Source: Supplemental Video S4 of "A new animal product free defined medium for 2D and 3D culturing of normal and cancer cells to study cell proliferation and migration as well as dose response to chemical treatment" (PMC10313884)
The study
The authors give the composition of a cell culture medium without foetal bovine serum, containing only human proteins, and test normal and cancer cell lines in it using growth curves, drug dose response and cell migration assays.

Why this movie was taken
It is one of several time-lapse videos of routine cultures, made because cells are usually seen only as still views. It shows human breast cancer JIMT-1 cells, untreated, on a flat surface in the defined medium. It is label-free phase holographic microscopy, in one panel: the colours are not stains. The signal comes from the phase shift of light through the cells, so thicker parts show and very thin cytoplasm may not. The paper gives no colour key; yellow is presumably the largest phase shift and dark the background. Cells attached for 24 h before imaging. Stated timing: one image every 5 min for 72 h; the file has fewer distinct frames than this implies, so the time per frame is unsure. No scale bar or clock is visible.

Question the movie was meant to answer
How do JIMT-1 cells look and behave over time in this medium?

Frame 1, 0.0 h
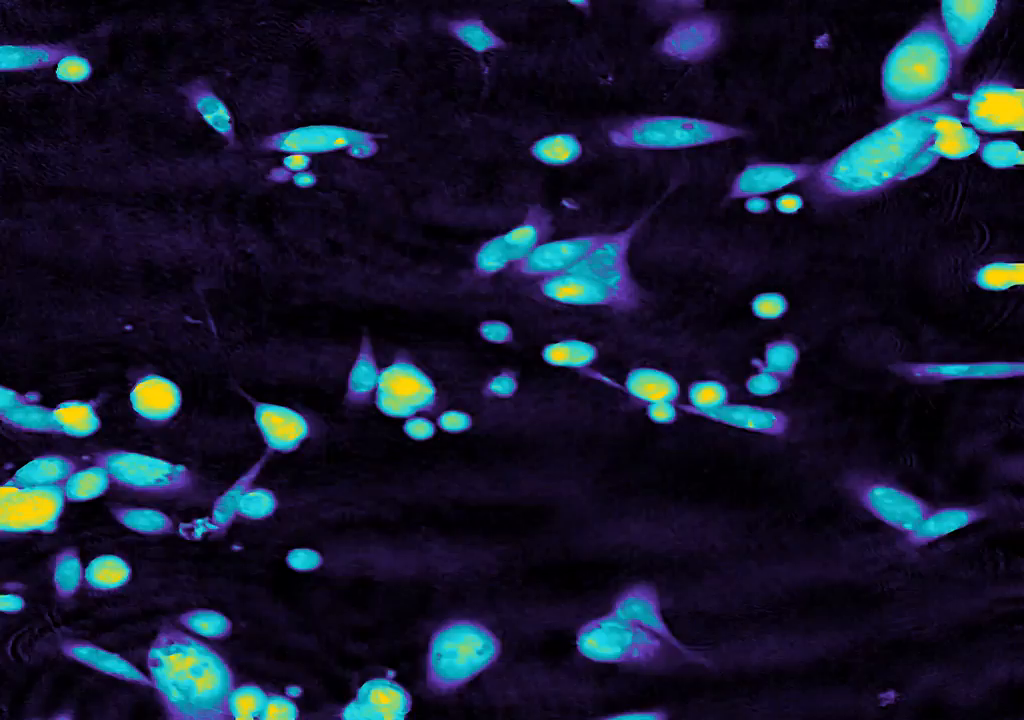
JIMT-1 cells are human breast carcinoma cells with amplified HER2, known from other work to resist trastuzumab and to express mesenchymal markers unusually strongly (PMC3380574). To grow on a flat surface, they must bind adsorbed proteins through integrins, spread by pushing out actin-driven protrusions, pull themselves along with actomyosin, and round up to divide. Serum normally supplies the adhesion proteins and growth factors, so the movie asks whether a defined medium with only human proteins can sustain this cycle.

After 24 h of attachment the population is sparse and mixed, with much free surface. Some cells have spread into flattened spindles with thin, tapering ends, so adhesion and polarisation clearly work here. Others are compact and give a large phase shift, because rounding up stacks the same material into a taller body; they could be in mitosis, poorly attached or dying, and one frame cannot separate these. Several cells touch in small groups, and one teardrop-shaped cell has thin processes, one reaching toward an elongated neighbour, perhaps an adhesion or a retraction fibre. Cell size varies widely. A giant cell at the edge of the field, possibly polyploid, is already full of low-phase, probably watery vacuoles, while the smallest round bodies may be small cells or apoptotic remains. A crumpled fragment beside the elongated neighbour is probably the remnant of a dead cell.

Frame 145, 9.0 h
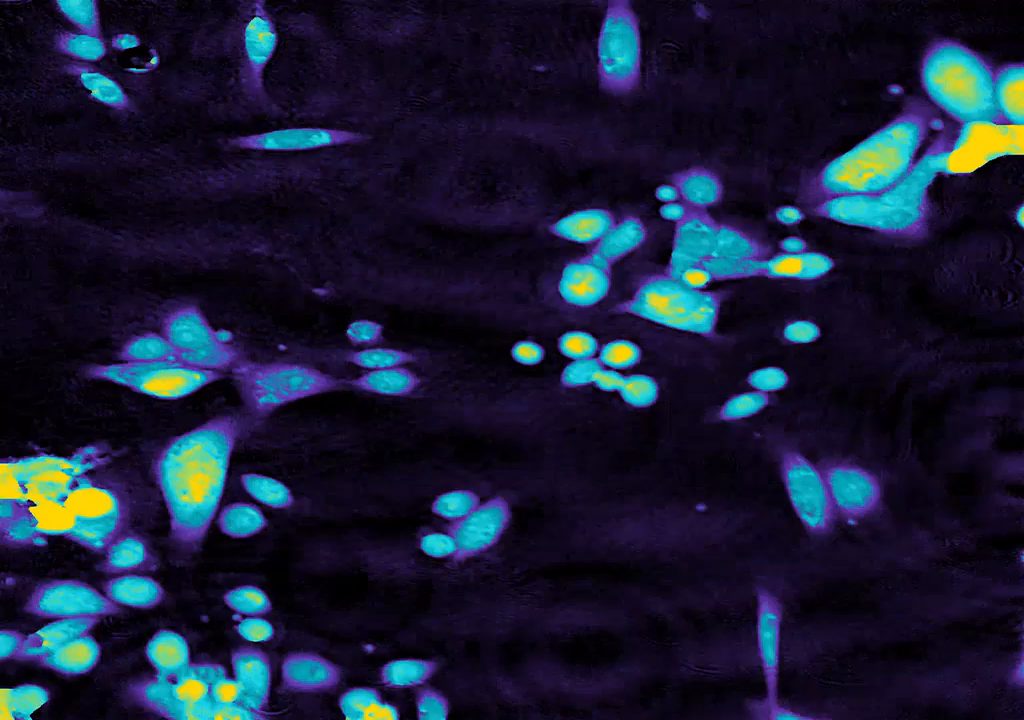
The JIMT-1 cells are strongly motile: over these hours most single cells change neighbours and shape, so the defined medium supports the full cycle of protrusion, adhesion and release, not just attachment. Contacts are loose. Spindles and small cells gather around the spread cells at the centre into a larger island, which by 9 h has partly scattered again, fitting weak cadherin-based cohesion in a partly mesenchymal line.

The vacuolated giant cell rounds into a tall body by 1.8 h and its vacuoles drop out of sight, either emptied or hidden by the thick cytoplasm. It then migrates inward as an elongated cell by 3 h, with a few vacuoles showing again by 5 h, rounds once more at 6 h and spreads as a single tapered cell. Its two roundings were therefore probably actomyosin contraction, although a failed division is possible. Another thick, round cell stays round for about 4.5 h, long for an ordinary mitosis, suggesting arrest or poor adhesion. It then joins the nearby tall clump, whose frayed edge at 9 h suggests dying cells or captured debris. I cannot trace any division with confidence.

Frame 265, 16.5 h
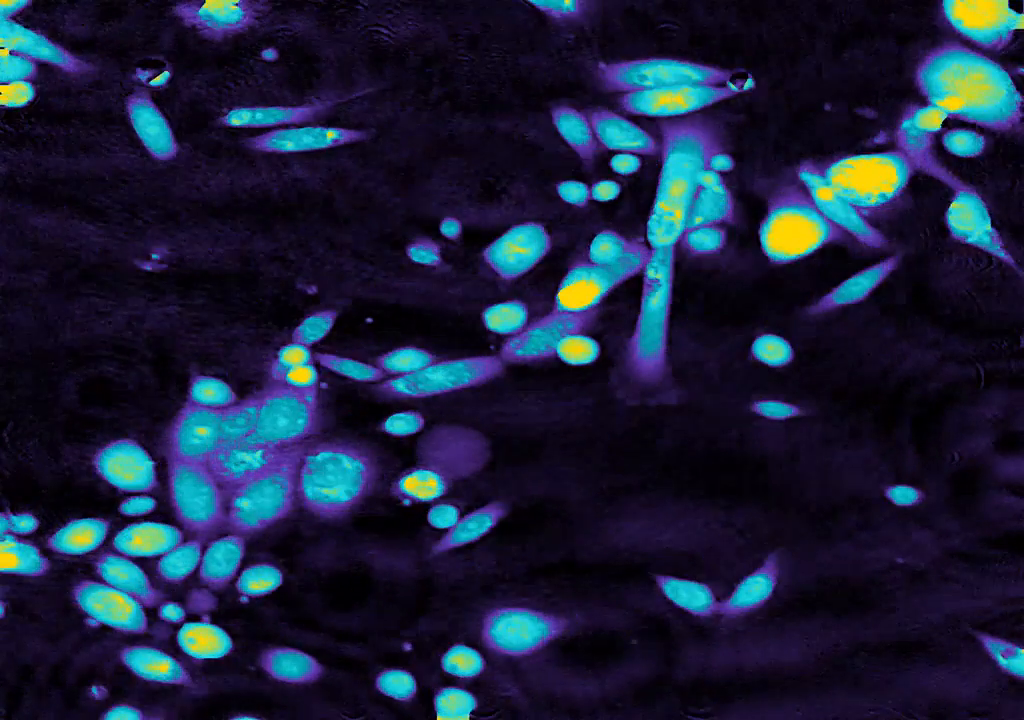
The JIMT-1 cells are now merging, spreading and dividing as well as migrating. Just outside the central group, one thick, round cell is single until 10.6 h and two similar bodies by 10.8 h. They stay close for almost an hour, as expected of mitotic rounding and cytokinesis.

The very large tapered cell moves inward with a broad front and narrow tail and reaches the central group by 14 h. The tall clump follows in the same direction, joins the spread cells by 12.8 h and carries two thick bodies until about 14 h. By 15.2 h it has flattened into a thin sheet holding several thicker, nucleus-like domes. Adhesion to the surface has probably won over contraction, so I was too quick to suggest that the clump was dying. The sheet could be closely joined cells or a multinucleate one, since thin borders may not show.

In the central group, cells send out long processes with widened tips that are gone by 15.2 h, probably failed adhesions or retracting tails. The very large cell rounds by 15 h, then appears to draw out from 15.5 h into a long column whose fan-like foot is probably a lamellipodium.

A faint, smooth disc appears beside a dense small cell at 13 h and persists, probably a swollen membrane balloon from a dying cell.

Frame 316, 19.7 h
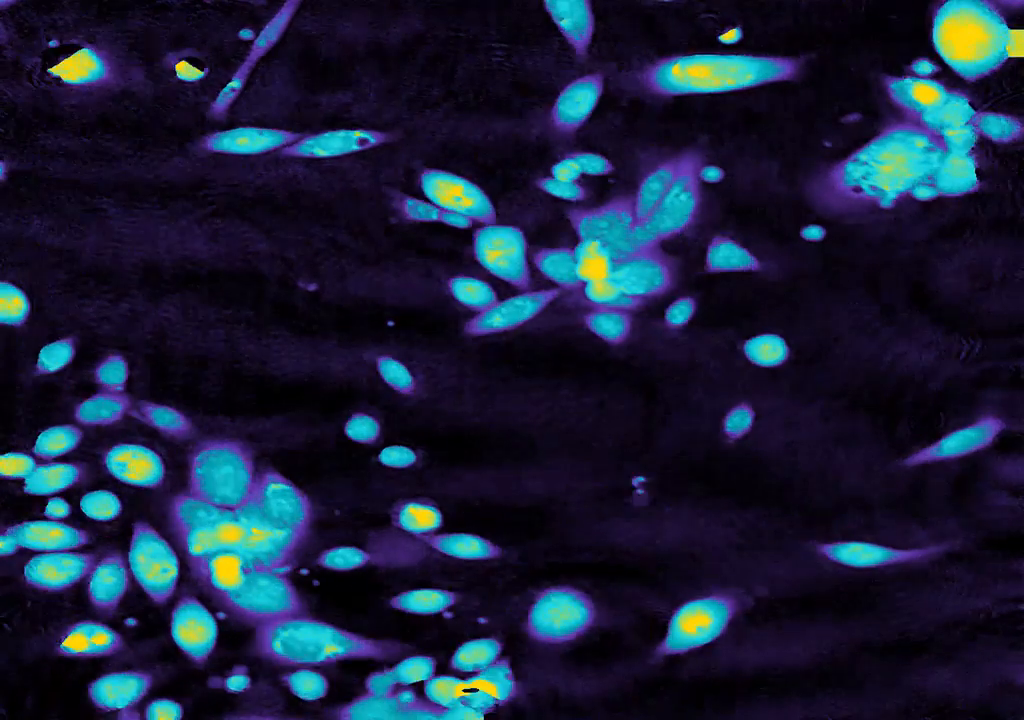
The JIMT-1 cells are now in a mechanical tug of war. The fan-like foot keeps advancing as its stalk thins, while a thick body at the opposite end moves away. Both hold until 18.8 h; by 19.0 h that body has separated and the foot is gone, with the central group compact again, so the foot's adhesions probably gave way and actomyosin recoiled the process within a quarter of an hour. Several bodies lie along the column by 18.2 h, so whether one stretched giant cell or a chain of cells was involved is unclear.

Of the two large, thick cells nearby, one elongates by 17.0 h and later migrates out of view. The other spreads a thin veil, so rounding was again reversible.

Small spindles pull off the flat sheet's edge, showing that its attached cells were at least partly separate. Thick bodies appear within it from 18.0 h, perhaps mitotic, contracting or overlying cells.

Beside the sheet, a rounded cell gives way to a lobed cluster of about three bodies at 18.6 h, then apparently smaller cells: a second candidate division, possibly multipolar. The faint balloon has become irregular, fitting collapsing membrane.

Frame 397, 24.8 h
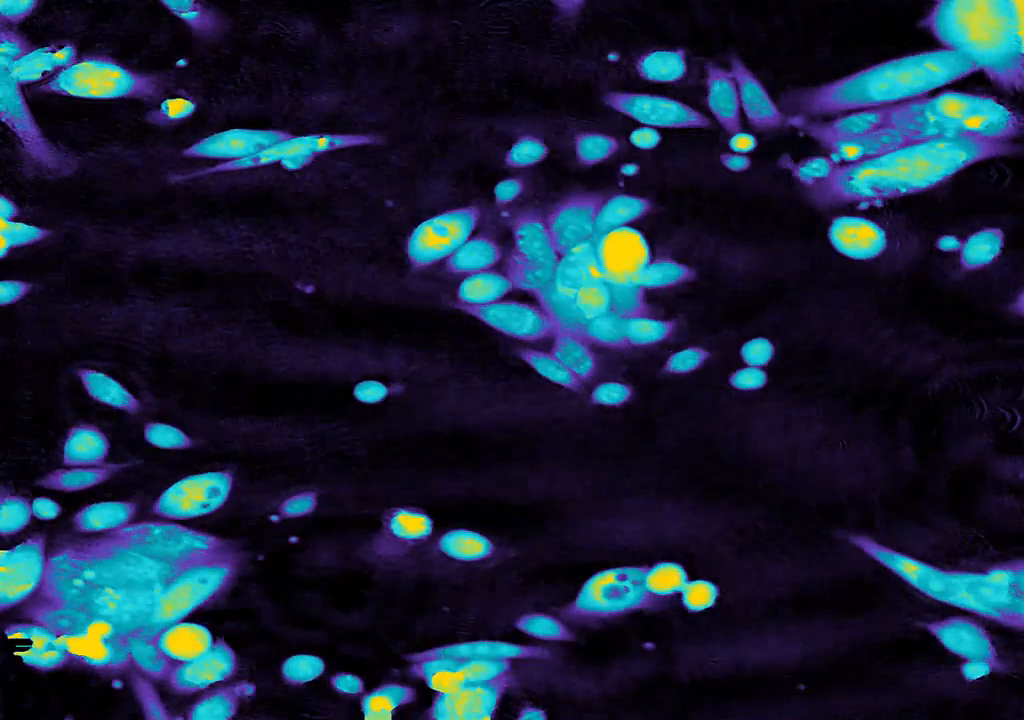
JIMT-1 cells now give clear evidence that they divide in this medium. Near the lower cluster, a small round cell is single until 21.5 h and two half-sized bodies by 21.6 h, still paired at 22 h. A small, nearly stationary round cell below the central group thickens, stays single until 23.8 h, is dumbbell-shaped at 23.9 h and is two bodies by 24.0 h that stay together through 24.8 h, fitting cytokinesis and daughter separation. Farther down, two cells have rounded by 23.9 h. One, already vacuolated before it rounded, respreads with its vacuoles; the other stays single until 24.5 h and is two thick bodies by 24.8 h. These beat the earlier lobed cluster as evidence.

The vacuoles give a low phase shift, so they are probably watery, perhaps macropinosomes, rather than lipid.

Rounding still does not mean mitosis: one large cell rounds by 20.5 h, joins the central group and alternates between long and round without visibly dividing. A body in the flat sheet stays thick from 20.5 to 23.1 h, then flattens as the sheet broadens. The ragged clump also opens into long, aligned cells by 24.8 h, so those cells were still able to spread.

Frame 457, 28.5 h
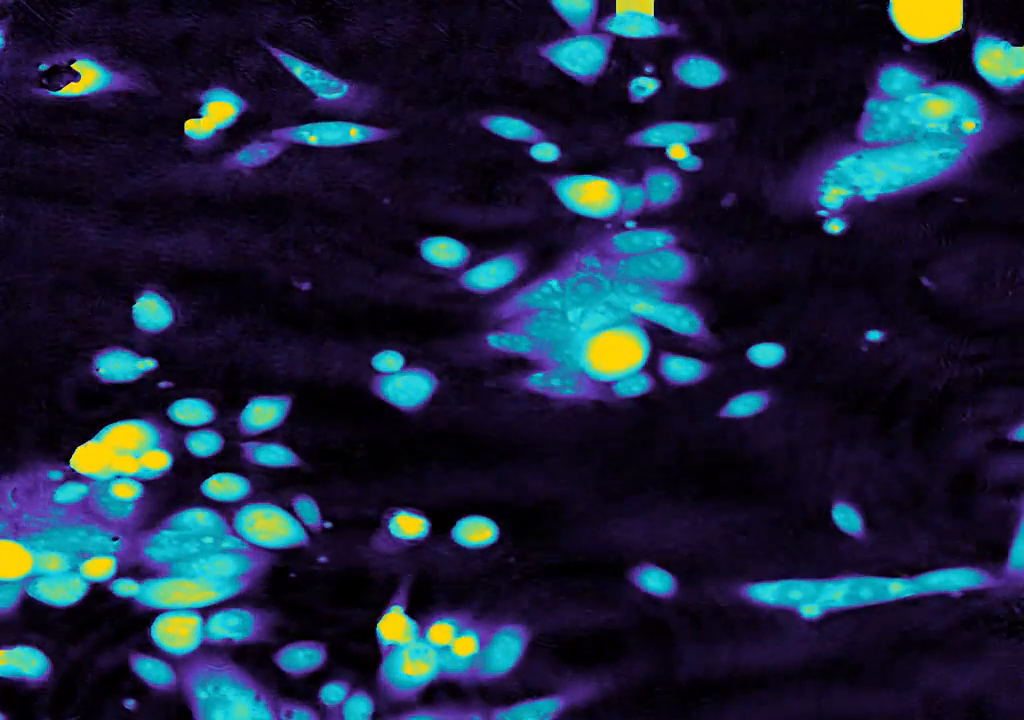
JIMT-1 division now looks more secure: the two thick bodies beside the vacuolated cell separate from it, flatten together by 26.0 h and regroup with it, as expected of daughters re-forming adhesions after mitosis. The pair below the central group also stays as separate, motile cells.

Vacuoles prove transient. The vacuolated cell above the flat sheet rounds as its vacuoles shrink, lacks visible ones by 26.6 h, then elongates. This fits watery compartments such as macropinosomes emptying or shrinking, though their fate is unseen.

The large central cell keeps cycling between round and long while crossing its group, probably through repeated actomyosin contraction and weak adhesion rather than mitosis. Meanwhile, a thick clump arrives over the sheet from 27.2 h, and the sheet draws apart into stacked, elongated cells joined by a thin veil, so much of it was multicellular. On the far side, cells retract a long process, then extend as a column with several domes, either a file of cells or one multinucleate cell.

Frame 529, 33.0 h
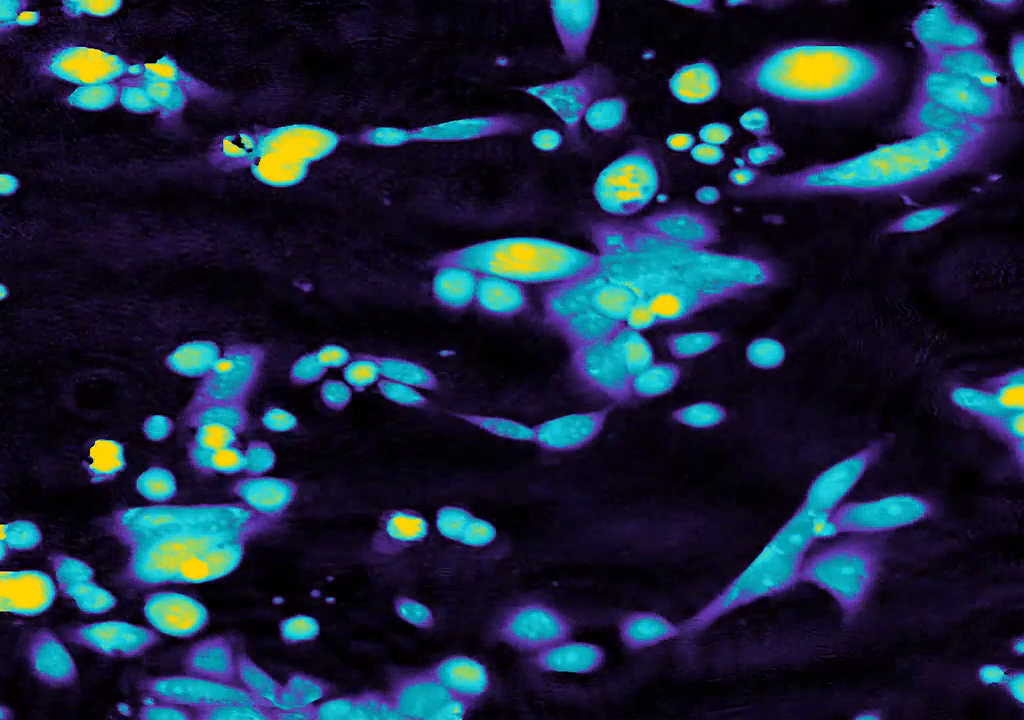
JIMT-1 cells now divide three times within half an hour. At the edge of the central group, two neighbouring cells thicken and round from 29.4 h; one is two bodies by 29.9 h and the other by 30.0 h. All four stay together and then pile into one tall mass by 31 h, so daughters can stack into what looks like one thick cell. In open space, a second round cell beside a thick, inactive neighbour stays single until 30.1 h and is two bodies by 30.3 h; these later sit side by side, as expected after cytokinesis. The neighbour is the dense cell with the remnant of a membrane balloon; it has barely moved for over ten hours, so it is more likely arrested or dying than in mitosis.

The far column was a file of cells, settling my earlier doubt: it shortens, draws out a thin strand from 29.8 h, and links with a chain extending from the lower cluster. The bridge gives way by 32.2 h, and the column opens into branching spindles, so cell contacts probably bear tension only briefly.

The thick clump climbs away from the sheet, stretching cells behind it, then separates and leaves them spread. The large central cell probably crosses its group, rounds at 31.5 h and elongates again, still without visible division.

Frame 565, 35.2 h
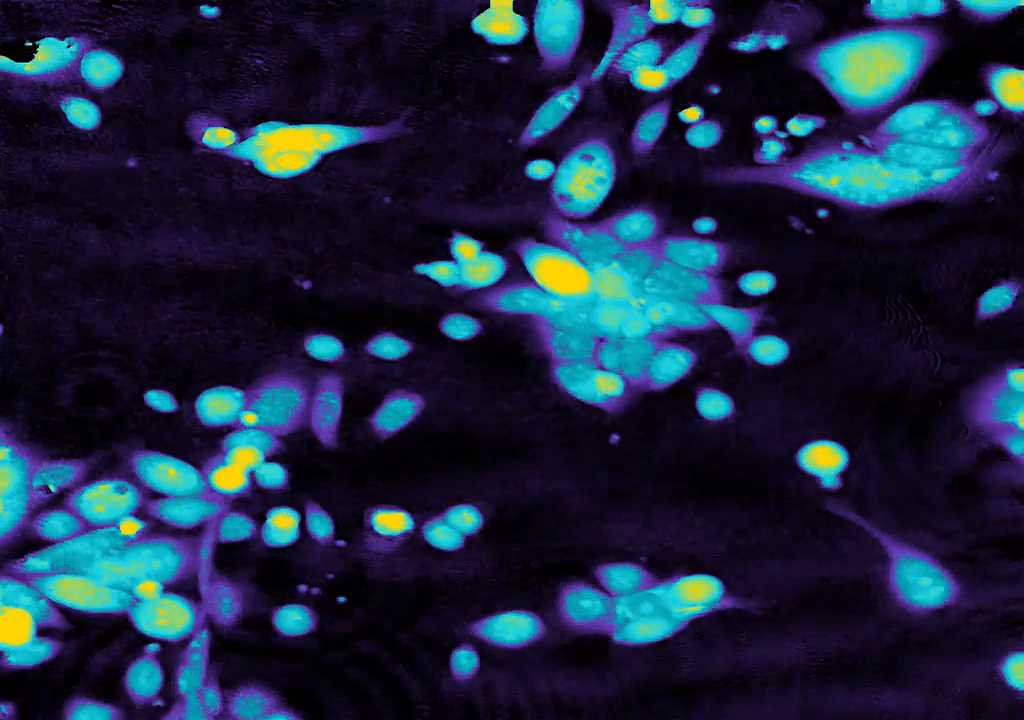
JIMT-1 cells now show both failing and forming connections between groups. The branching spindles pull apart by 33.8 h: one part contracts into a cluster with the lower cells, while the other crawls away and splits into a round cell and a teardrop cell whose thin tail is probably still attached at the rear. Meanwhile, the lower cluster draws out a strand that narrows and lengthens from 34.1 h, reaching the column of cells above the flat sheet. A body bulges along it at 34.9 h, so it probably contains several cells.

A very thick, ragged body above the sheet becomes smooth by 33.4 h, elongates and joins its neighbours without visibly dividing. Ragged edges can therefore be a reconstruction error on steep cells, which weakens my earlier inferences of dying cells.

The large cell near the far clump also flattens undivided, and the central sheet contracts into distinct domes, so it is probably multicellular. The recent daughters remain side by side.

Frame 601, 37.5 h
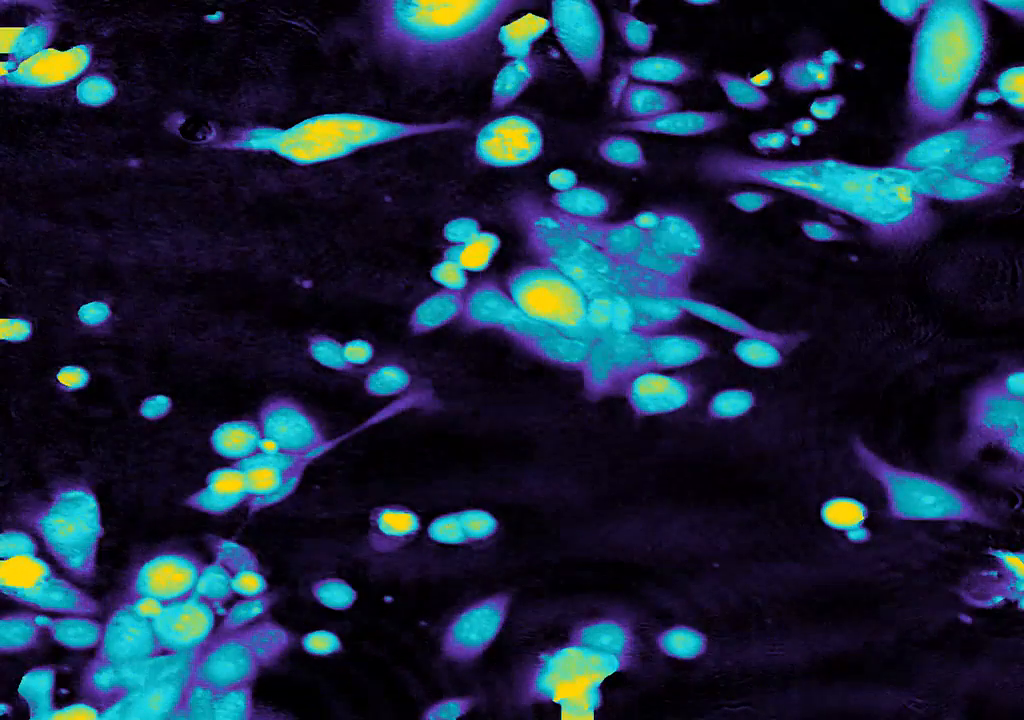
JIMT-1 cells now turn a bridge between groups into migration. The strand lets go of the thick cells at its upper end by 36.0 h and swings outward with a widened, probably lamellipodial tip that keeps advancing. Slender bodies move along behind it, and by 37.5 h its upper part lies against the column, with only a thread toward the lower cluster. The front's new adhesions have probably outpulled the rear contacts, and the separate bodies support a file of cells. A large textured cell also leaves the flat sheet as a single elongated body, further evidence that the sheet was multicellular.

The teardrop cell loses its tail by 35.6 h and changes its long axis repeatedly, so rear release and repolarisation can take less than half an hour. The large cell near the far clump contracts, then elongates, while the central one flattens and rounds again; neither visibly divides. The paired daughters and their thick, round neighbour barely move, so that neighbour still looks arrested.

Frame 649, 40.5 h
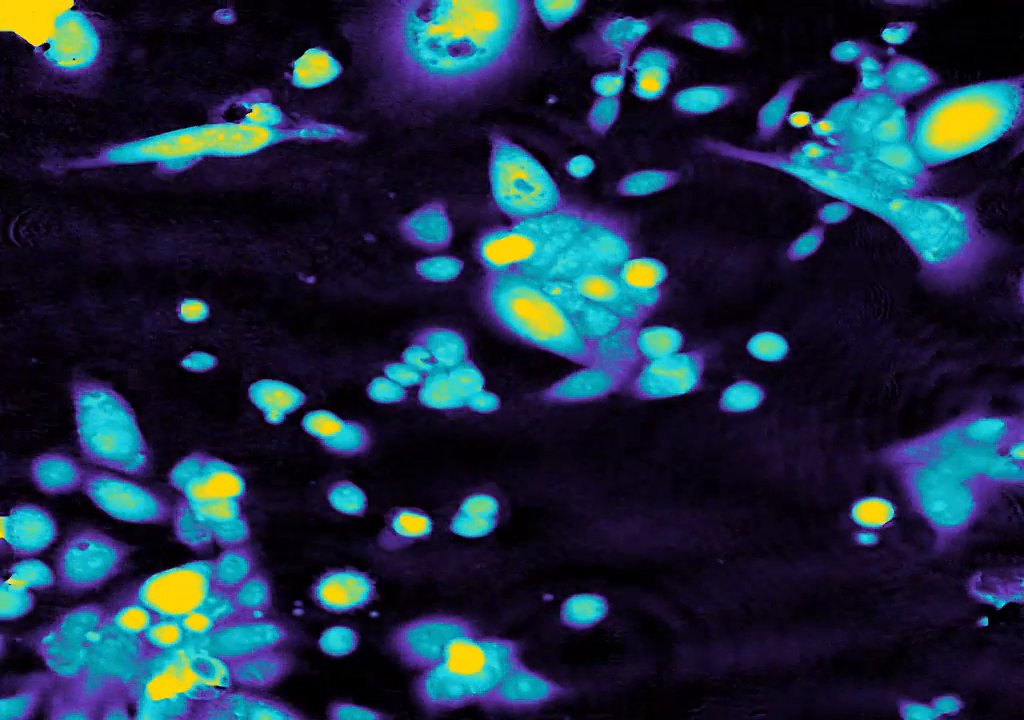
JIMT-1 cells now complete a division with a credible sequence. Above the lower cluster, two adjoining cells part and are thick and round by 38.1 h. One stays round until 39.6 h, is bilobed at 39.75 h, two smaller bodies by 40.0 h and still a close pair at 40.5 h. About an hour and a half of rounding is plausible for mitosis and cytokinesis in a carcinoma line; its companion does not visibly divide. The earlier daughters swivel but stay paired beside the still-inactive round cell.

The advancing process turns toward the central group while its rear stalk thins to a barely visible thread. Slender bodies appear near its path by 39.5 h, and a cell still trails a long process at 40.0 h that is gone by 40.5 h. Probably tip adhesions held while the rear stretched, then contraction gathered the cell in.

The teardrop cell joins a large spread neighbour, with a brief long tail at 38.5 h. A round cell above the central group spreads, gains a probable vacuole and reaches the group, which contracts its own outgrowth.

